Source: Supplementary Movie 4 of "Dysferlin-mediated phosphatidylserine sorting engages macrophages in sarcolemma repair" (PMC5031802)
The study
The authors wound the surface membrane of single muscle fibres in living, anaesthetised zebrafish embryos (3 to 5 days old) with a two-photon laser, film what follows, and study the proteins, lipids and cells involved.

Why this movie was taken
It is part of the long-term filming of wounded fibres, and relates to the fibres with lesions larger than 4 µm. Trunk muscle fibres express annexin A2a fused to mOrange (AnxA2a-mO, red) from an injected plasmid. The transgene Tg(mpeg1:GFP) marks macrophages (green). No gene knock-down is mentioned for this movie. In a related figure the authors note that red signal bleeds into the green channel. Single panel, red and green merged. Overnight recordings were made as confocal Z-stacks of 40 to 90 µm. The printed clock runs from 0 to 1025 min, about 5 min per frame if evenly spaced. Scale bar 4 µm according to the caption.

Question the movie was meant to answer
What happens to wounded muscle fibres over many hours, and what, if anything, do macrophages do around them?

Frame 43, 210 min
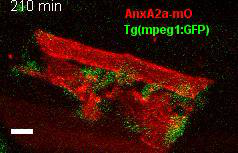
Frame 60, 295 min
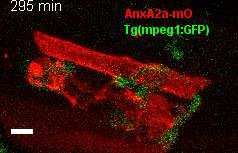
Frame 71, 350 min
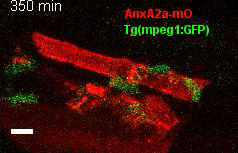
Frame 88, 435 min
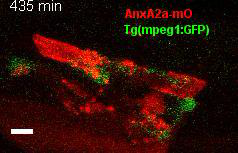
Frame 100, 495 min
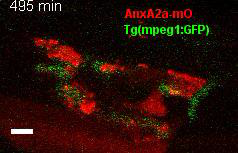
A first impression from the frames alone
Stumps keep smooth, bright annexin long after the break, so some pieces may have closed off. Seen: after the first fibre lost its middle, its far stump held annexin for hours, and the wedge left from it stays smooth, evenly bright and similar in area until 1025 min. The neighbour's stumps are also smooth and sharply edged just behind the torn region at 435 min. Known: an open cell should lose soluble protein, and annexin fixed on membranes by calcium usually looks clumped or rim-like. Inference: damage may be contained along the fibre, with some stumps sealing or forming a barrier although the fibre never rejoins. 'No resealing' would then hold for the whole fibre but not for each piece. Annexin trapped on dense contracted myofibrils could look the same.

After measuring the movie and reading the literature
One smooth muscle remnant outlasts its cleared neighbours
As macrophages cleared two badly damaged zebrafish muscle fibres, one smooth red piece out of four broken ends lasted at least nine more hours, but whether it was sealed is untested, and a dead fibre shown in the same paper also keeps this red label for 900 minutes.

A muscle fibre with a wound too large to patch dies, and macrophages clear it. The first reader asked whether pieces of such a fibre might close off, because red annexin A2a stayed bright and smooth in the stumps. Whether anything sealed is untested: there is no dye, mobility, calcium or z-section data, and none can be recovered from a merged projection.

What is seen is narrower than claimed. One of four broken ends, in two fibres of one fish, leaves a lasting smooth piece. It is found in 110 of 110 frames from 480 to 1025 min, its core falling only from 151 to 137 grey levels. It has no bright rim. It is smoother than all 54 windows measured in the earlier stump, and about as smooth as a dim neighbouring fibre. Its area is not constant: median 302 px, then 420, then 368, rising as debris from the second fibre touches it. Macrophages reach it, and one drapes over it at about 800-815 min and leaves it behind.

The neighbour's stumps do not fit the claim. At 435 min the left face is granular with a macrophage on it, and its edge then retreats about 86 px in 90 min. The right stump keeps its average brightness for about 100 min, but its lumen empties towards the tear, and only a thin remnant is left by about 560 min.

The inference needed an open or dead fibre to lose annexin. The paper shows otherwise: a dead fibre in a macrophage-depleted fish is still bright at 900 min. Movie 2 and the authors' reply explain this as calcium-driven binding to internal membranes. That fibre was dead but not torn, so it removes the argument for sealing without identifying the wedge.

I favour an uncleared dead remnant (about 42%), then a separate expressing cell uncovered by clearance (27%), then a sealed fragment (18%). Smoothness and survival of macrophage contact count against my first choice. A weak rise in green around the wedge at some times leaves partial engulfment possible.

No other opened movie follows a torn fibre (0 of 3). The nearest paper is the source itself, PMC5031802: Supplementary Fig. 2a prints this wedge at 900 min without comment, although its captions speak of removal within 600 or 900 min. That mismatch, for one remnant, is what remains. The movie's 4 um scale bar also looks about 2.7 times too long against that figure (inference).

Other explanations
(a) Separate living cell or short fibre expressing AnxA2a-mO, uncovered when the first fibre was cleared: about 27%. For: smooth dome visible in projection from about frame 60; texture like the dim fibre; about 10-12 um across if the figure's scale is right (inference); macrophages leave it. Against: no z data; its red is close to the stump around it (about 130 against 147).
(b) Sealed, still-closed fragment: about 18%. For: rimless, even, steady label; spared. Against: only 1 of 4 ends; no membrane evidence; label also lasts in a dead fibre; area not constant.
(c) Material inside a macrophage: about 9%. For: G/R rises to a median 0.09-0.10 at frames 134-159 and 186-206, at or just above the 0.083 of macrophage-free fibre. Against: median 0.059-0.061 with 0 of 37 frames above 0.10 at frames 97-133; it does not migrate beyond tissue drift.
(d) Imaging artefact: about 4%. Saturation, duplicates and drift rejected; projection can still exaggerate smoothness.

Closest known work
PMC5031802 (source; opened) is nearest. Same: annexin long retained in a dead fibre, and clearance by macrophages. Left as new: only that one remnant in this movie outlasts the stated removal time; it is printed but not remarked on. No new mechanism.
PMC3313851 (opened by keyword): amputated tadpole and zebrafish tails; tadpole stump fibres retract and some die, and no fibre fragmentation was found. Differs: amputation, days, no annexin or sealing test in the passages read.
PMC4920144 (opened by keyword): larval zebrafish wounds; precursor cells fuse to existing and damaged fibres. Differs: no stump sealing in the passages read.
PMC10422711 (opened by keyword): human regenerating fibres after necrosis; segmental damage mentioned in passing.
PMC7565960 (abstract only): AnxA2 and dysferlin in focal repair.
From memory, a lead only: electron microscopy of new membrane closing torn mammalian stumps; not found in these searches.

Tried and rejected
Saturation, duplicate frames and drift: rejected as causes. Early debris drift track: replaced by a check. Single-spot smoothing of the stump over time: not upheld at nine positions. Texture windows on the upper fibre (0.13-0.31): they cross fibre edges, not used. 'A second smooth body shows smoothness is common': weakened, since that body is measurably rougher (0.040-0.059) than the wedge. Bright torn face as an annexin seal: it is granular, has a macrophage on it and retreats. Tracking of the second body failed where bodies merged; its path after frame 138 is by eye. One-frame bright oval at frame 134 ignored. Searches on stump sealing gave no direct match.

